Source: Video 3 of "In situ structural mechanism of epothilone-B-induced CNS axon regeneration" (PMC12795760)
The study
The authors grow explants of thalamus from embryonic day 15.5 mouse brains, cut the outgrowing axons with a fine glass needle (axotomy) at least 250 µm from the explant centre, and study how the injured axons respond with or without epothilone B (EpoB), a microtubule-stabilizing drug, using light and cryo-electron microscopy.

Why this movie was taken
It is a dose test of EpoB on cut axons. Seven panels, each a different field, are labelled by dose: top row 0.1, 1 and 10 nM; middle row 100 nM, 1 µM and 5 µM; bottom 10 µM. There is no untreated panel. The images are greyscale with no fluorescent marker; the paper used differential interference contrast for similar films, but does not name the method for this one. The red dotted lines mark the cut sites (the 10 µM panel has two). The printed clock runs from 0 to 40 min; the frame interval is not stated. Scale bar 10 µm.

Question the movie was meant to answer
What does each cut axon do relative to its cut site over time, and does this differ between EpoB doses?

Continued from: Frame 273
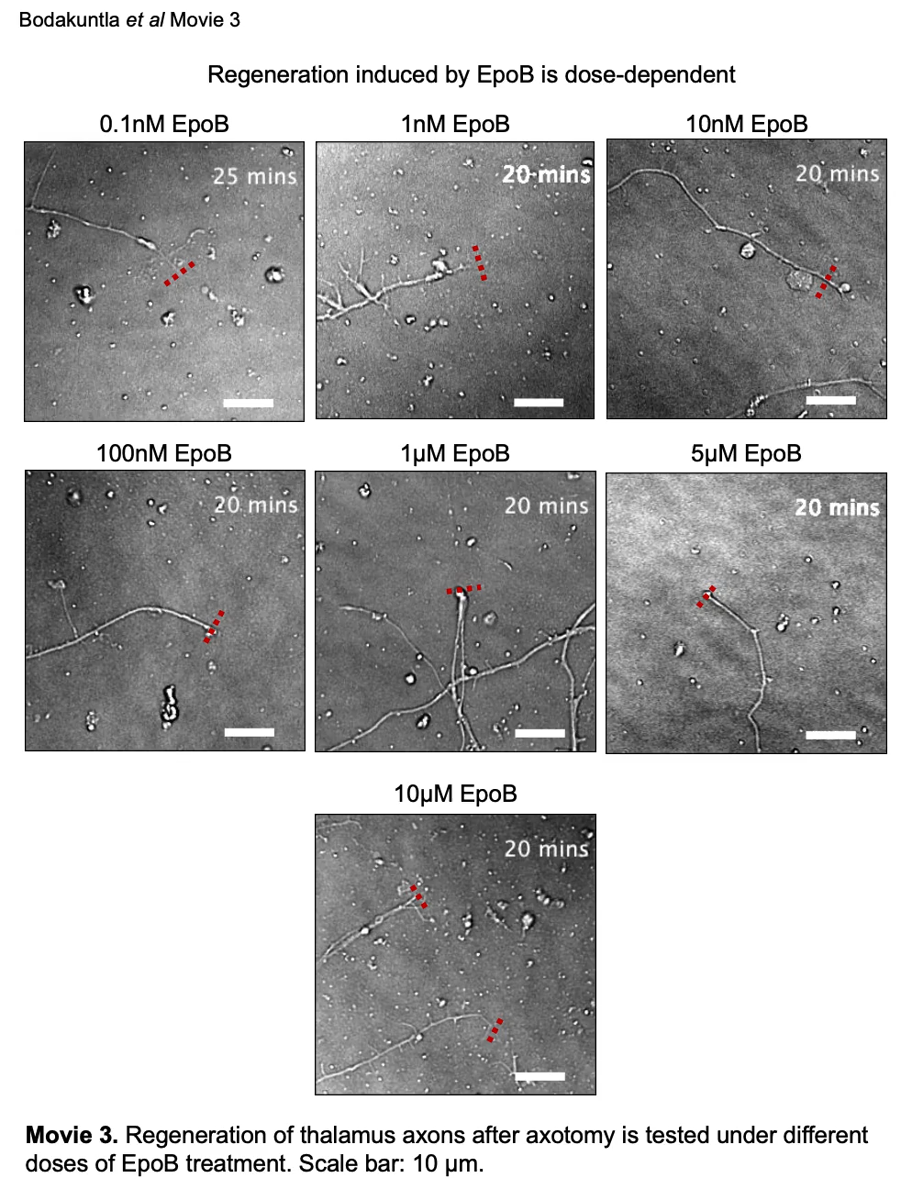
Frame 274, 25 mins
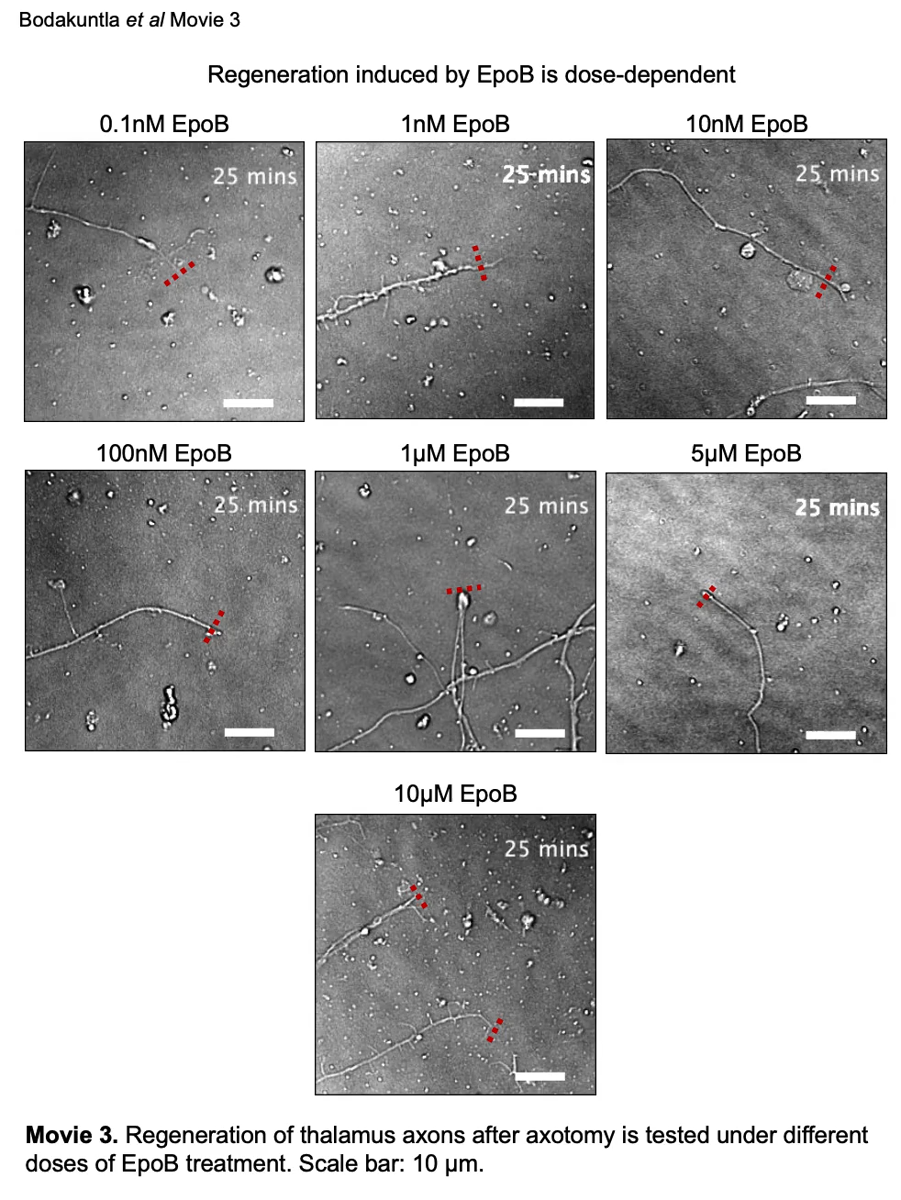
The 1 nM axon has shifted its protrusion toward the injured end. Its large branches have gone within five minutes, leaving a loop 23-31 µm behind the cut and a thicker, rougher shaft from there to the wound, while the tip has recovered from about 2 µm short of the line to about 5 µm past it. Such fast loss argues against consolidated collateral branches. It fits growth-cone-like material travelling along the shaft and reaching the end, whether as a wave in this axon or as a follower growing along it. Microtubule tracks probably help supply the tip, but they cannot be seen.

At 10 nM the part beyond the rounded body, faint five minutes ago, is now a distinct process ending about 6 µm past the cut, so modest regrowth is well supported here; the side process near its wound has gone. The 1 µM axon has instead drawn its terminal bulb back by about a micrometre, as an early retraction bulb might.

The 100 nM tip has pushed out again to about 2 µm past its line with a rounded end; the 5 and 10 µM stumps show no clear advance. The 0.1 nM panel was already at 25 minutes.

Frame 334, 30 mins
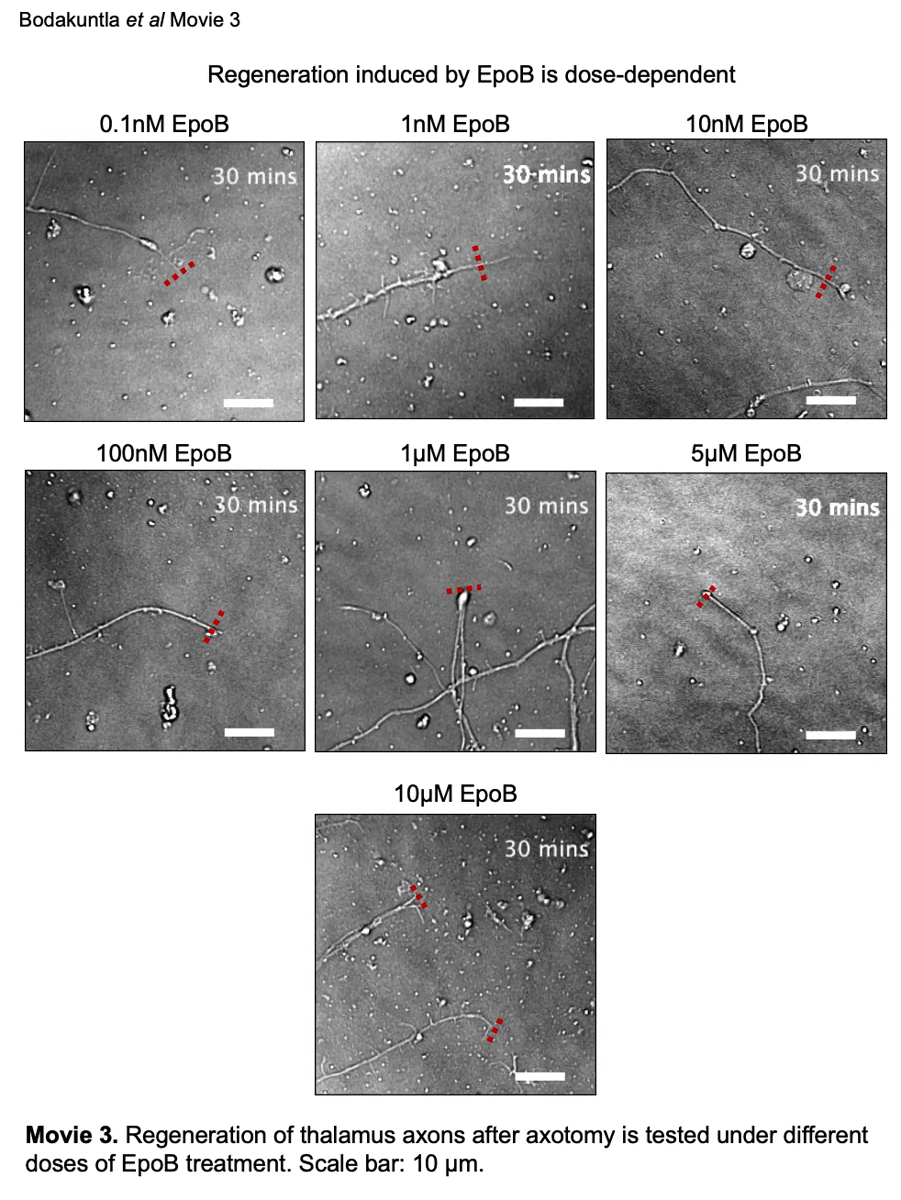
The 1 nM axon is now extending from its injured end. Its fine tip can be followed, faintly at the end, to roughly 10 µm past the cut, about twice as far as five minutes ago, an advance of around 1 µm per minute. The loop on its shaft has gone, and new fine processes have appeared about 10 µm behind the cut, so the active zone has moved still closer to the wound. Membrane once held along the shaft has probably been carried forward or resorbed. That pace suits axon growth, with actin leading and microtubules following. The new stretch is so thin, however, that it could still be a long filopodium without microtubules, or a follower axon.

The 10 nM process keeps its length, about 6 µm past the line. The 100 nM tip remains about 2 µm past its own. The 1 µM bulb has narrowed again near its cut, so my early retraction-bulb reading was too strong. The 0.1 nM swelling and strand persist. At 10 µM the side branch of one axon has let go of the fragment it was touching and drawn back, so contact did not stabilize it, and its main end has not moved; nor has the 5 µM end. Sustained outgrowth therefore favours low nanomolar doses so far, but from single axons.

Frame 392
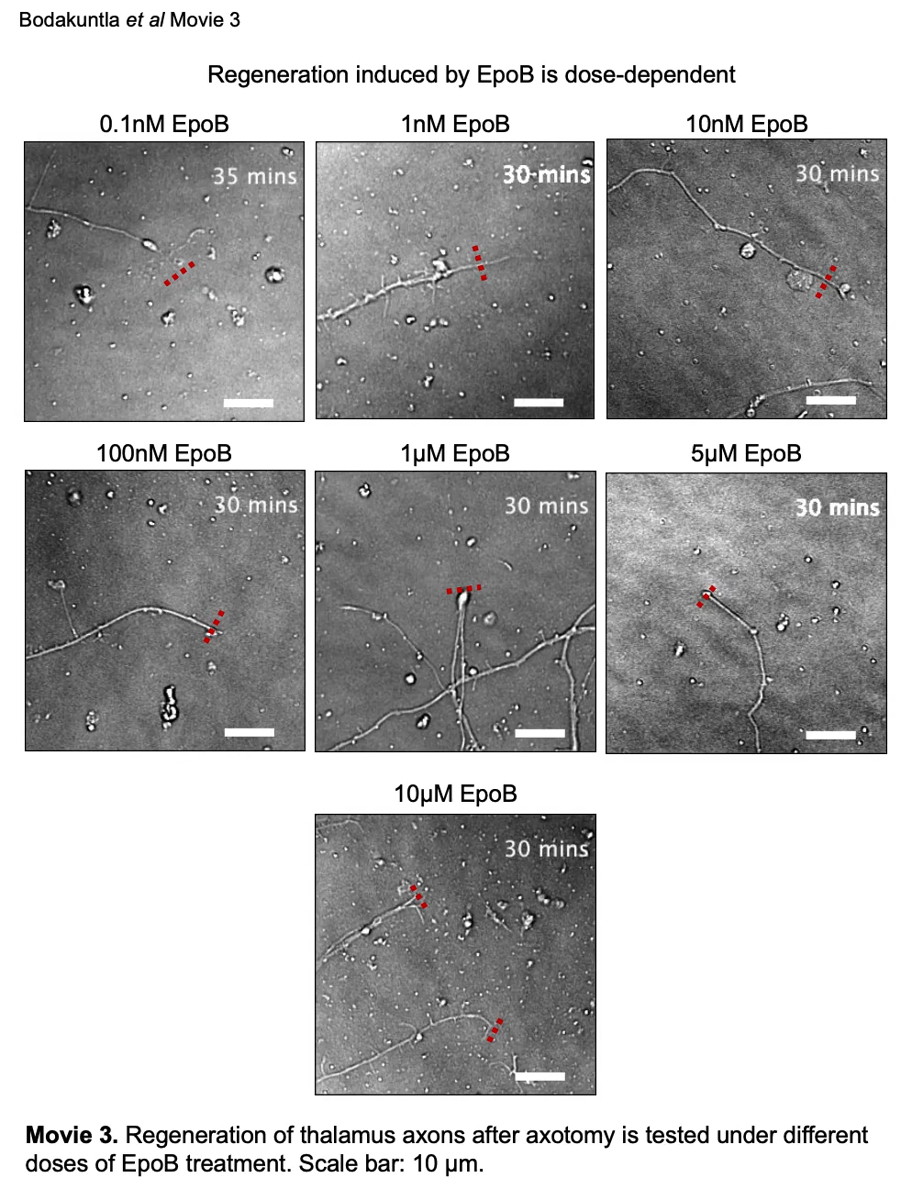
At 0.1 nM, the only dose whose clock has advanced, the thin link between the swelling and the wound is at its faintest. Near the line it can no longer be told from the background, so the visible axon now ends in a compact, rounded bulb about 7 µm behind the cut. The bulb stands where the swelling has been throughout, and the shaft behind it is continuous. If the strand is really gone, the axon has shortened by losing its distal stretch, not by pulling the whole shaft back.

That loss is not certain: a strand this thin drops out of view with a small change in its width or in focus, and five minutes ago it was still traceable. What is firmer is that material has become concentrated in the bulb, which has rounded up. Cargo probably still arrives along surviving microtubules but stalls where they end or become disorganized, though neither is visible, so a retraction bulb remains the likeliest reading. The other six doses still show 30 minutes, so whether the 1 nM tip keeps extending is untested.

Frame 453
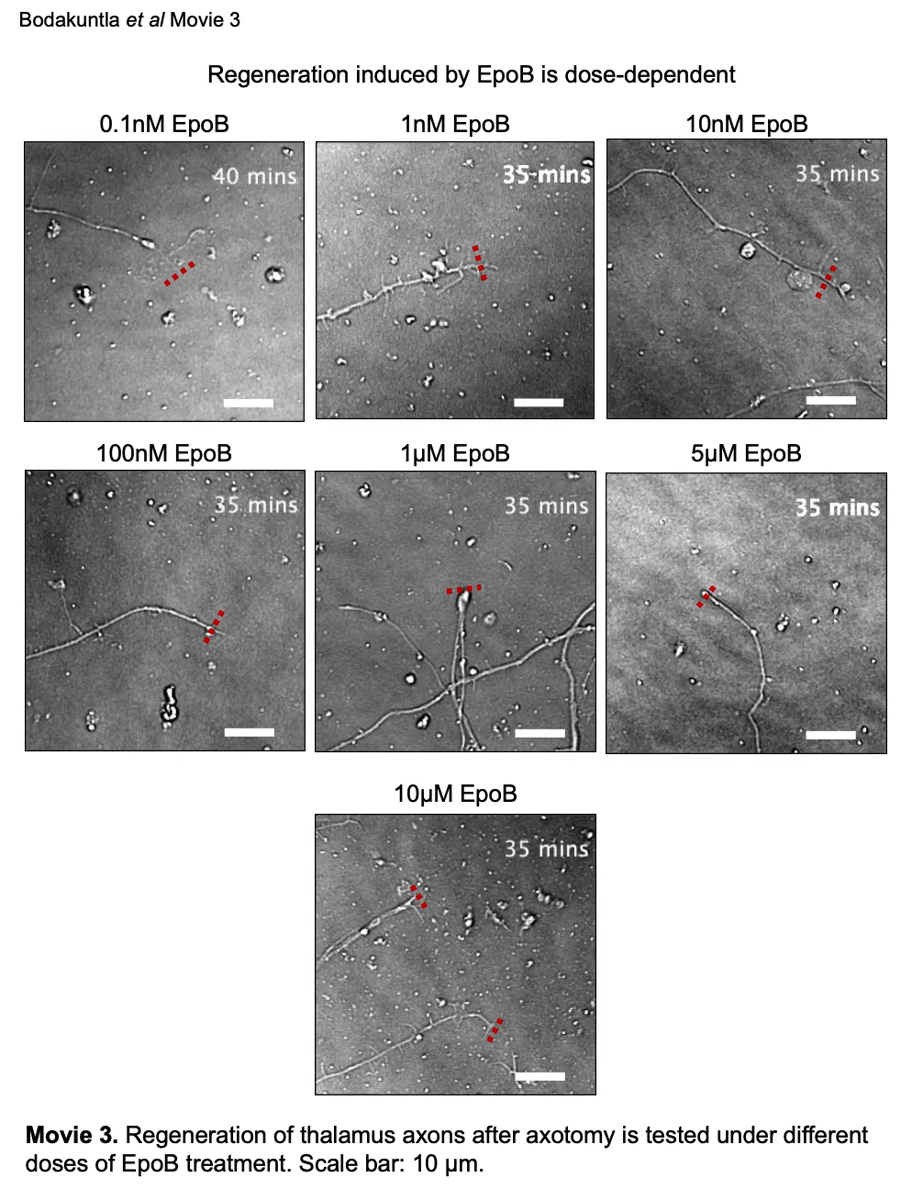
The 1 nM axon has pulled back most of its new tip. Its leading end now lies only about 4 µm past the cut, some 6 µm shorter than five minutes ago. So quick a withdrawal suits a long, actin-based filopodium, or a very thin process not yet consolidated by microtubules, so I read the previous advance too readily as sustained axon extension. The axon has not collapsed: its shaft still reaches the line, a dense lump lies about 10 µm behind it, and fine side filaments and a new folded process about 7 µm long spring from about 4 µm behind the wound. Membrane from the tip may have been redeployed there, or the axon may be searching by repeated extension and withdrawal.

At 0.1 nM, now at 40 minutes, the bulb stays 7-8 µm short of its cut with no regrowth. The strand beyond it is faintly visible again, so it had thinned rather than vanished, and bead-like bodies have appeared along the shaft just behind the bulb, perhaps cargo still arriving. The 10 nM tip keeps its length, about 6 µm past the line, and has regrown a fine side process of about 5 µm near its wound, making it steadier than the 1 nM axon. The 100 nM tip is very thin and about 3 µm past its line. The 1 µM, 5 µM and 10 µM stumps show no clear advance.

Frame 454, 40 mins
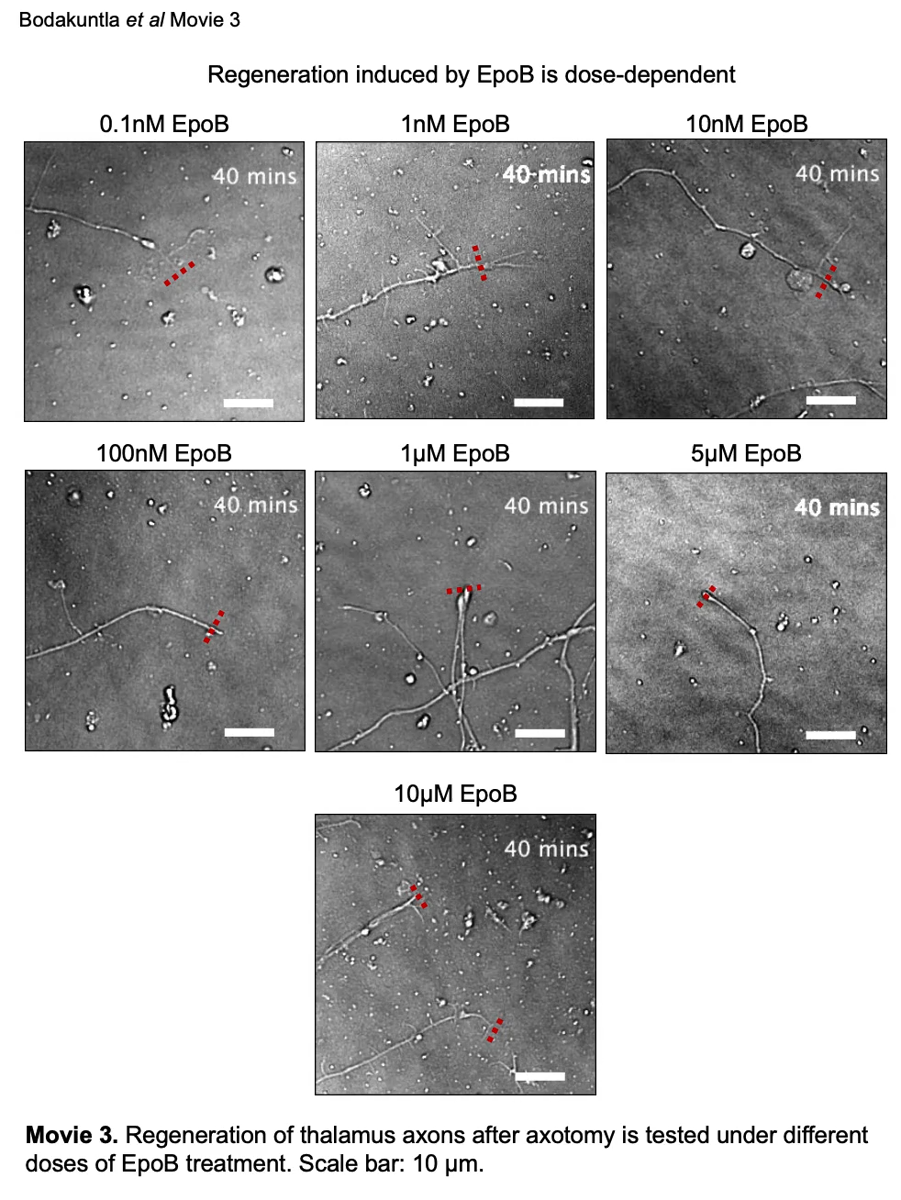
The 1 nM axon is extending again from its wound, this time as a fork. Two fine processes reach about 10 and 12 µm past the cut, up from about 4 µm five minutes ago, and a longer one, about 14 µm with a short twig, has grown from the shaft about 4 µm behind the line, where the folded process is gone. This supports repeated extension and withdrawal as a search. Actin probably drives the thin branches, fed by membrane carried along the surviving shaft; whether microtubules have entered to hold them is not visible.

At 10 nM the main tip stays about 5-6 µm past its line, while the side process near the cut has doubled to about 11 µm and branched, so this axon is also protruding more actively. At 100 nM the process past the line is only about 2-3 µm long, but it has thickened from a faint thread into a clear extension of the shaft, so it may be consolidating.

The 1 µM, 5 µM and 10 µM main ends still lack outgrowth, and 0.1 nM was already at 40 minutes. Over 40 minutes, 1-10 nM looks most permissive, perhaps because higher doses over-stabilize microtubules, but single axons and no untreated panel leave this tentative.

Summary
Thalamic axons depend on microtubules for support and transport, and on actin to drive protrusion. A cut disrupts both at the wound, so the stump must reseal, then rebuild a tip or withdraw. EpoB stabilizes microtubules, though neither polymer is visible here. At 0 minutes all stumps ended within about 2 µm of their cuts.

The 0.1 nM axon had a swelling about 8 µm behind its wound from the start. The stretch beyond it thinned to a strand from 15 minutes, while the swelling filled and rounded into a bulb that hardly moved. The 1 nM tip swung back and forth: about 2 µm short of the cut at 5 minutes, 5 µm past at 10, short again at 20 while large processes stood 24-30 µm back on the shaft, about 10 µm past at 30, 4 µm at 35, and forked to 10-12 µm at 40. The 10 nM axon crossed its cut by 10 minutes, grew past a nearby body to about 6 µm by 20-25, held that length, and extended a side process to about 11 µm by 40. The 100 nM tip fluctuated 1-3 µm past its line and had thickened by 40. The 1, 5 and 10 µM main ends neither clearly regrew nor withdrew.

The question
The movie answers partly. It shows what each cut axon did: the 0.1 nM axon lost substance from its end, the 1 nM axon extended and withdrew repeatedly, the 10 nM axon regrew modestly and steadily, the 100 nM axon gained 2-3 µm, and the 1-10 µM axons stalled. The 10, 20, 30 and 40 minute frames, compared with 0 minutes, show this best. The pattern fits the dose dependence stated in the movie's title, with an optimum around 1-10 nM. It cannot establish that optimum, because each dose has only one or two axons and there is no untreated panel. In the paper's separate 30-minute movie, untreated cut axons stall or draw back, so a stall at 0.1 nM or at micromolar doses may simply be no benefit. In uncut cortical neurons treated for three days, picomolar EpoB promoted axon growth and 10-1000 nM inhibited it [PMC5107872], so the best dose need not be the same for long growth as for the first 40 minutes. The thin 1 nM processes had already withdrawn more than once, so protrusion is not yet lasting regeneration.

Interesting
First, at 1 nM protrusive activity moved along the shaft toward the wound: about 35 µm back at 10-15 minutes, 24-30 µm at 20 and about 10 µm at 30, roughly 2 µm per minute. The tip withdrew at 20 minutes as it approached, then extended. Actin waves in hippocampal neurites travel at 2-3 µm per minute and make the tip retract as they arrive, though in that study they did not increase net growth [PMC5741660]. A follower axon could look the same. I am moderately sure of the sequence, not the cause. Sparse membrane labelling with live actin and tubulin markers, imaged every few seconds, would separate them.

Second, the 0.1 nM bulb filled in place while the stretch beyond it thinned, after a dense body had apparently moved out to the wound at 5-10 minutes. The axon may empty its end up to a microtubule boundary rather than recoil. I am fairly sure of the thinning, but the strand was faintly visible again at 40 minutes, so complete loss is not shown. EB3 imaging, calpain inhibition and cryo-electron tomography of the bulb could test this.

Third, one 10 µM axon sent a side branch to a fragment beyond its cut (10-25 minutes) and then let go, while its main end stayed still. High EpoB may spare thin protrusions but impair rebuilding of a tip; this is tentative. Drug washout, and paired cut and uncut axons at each dose, would test it.

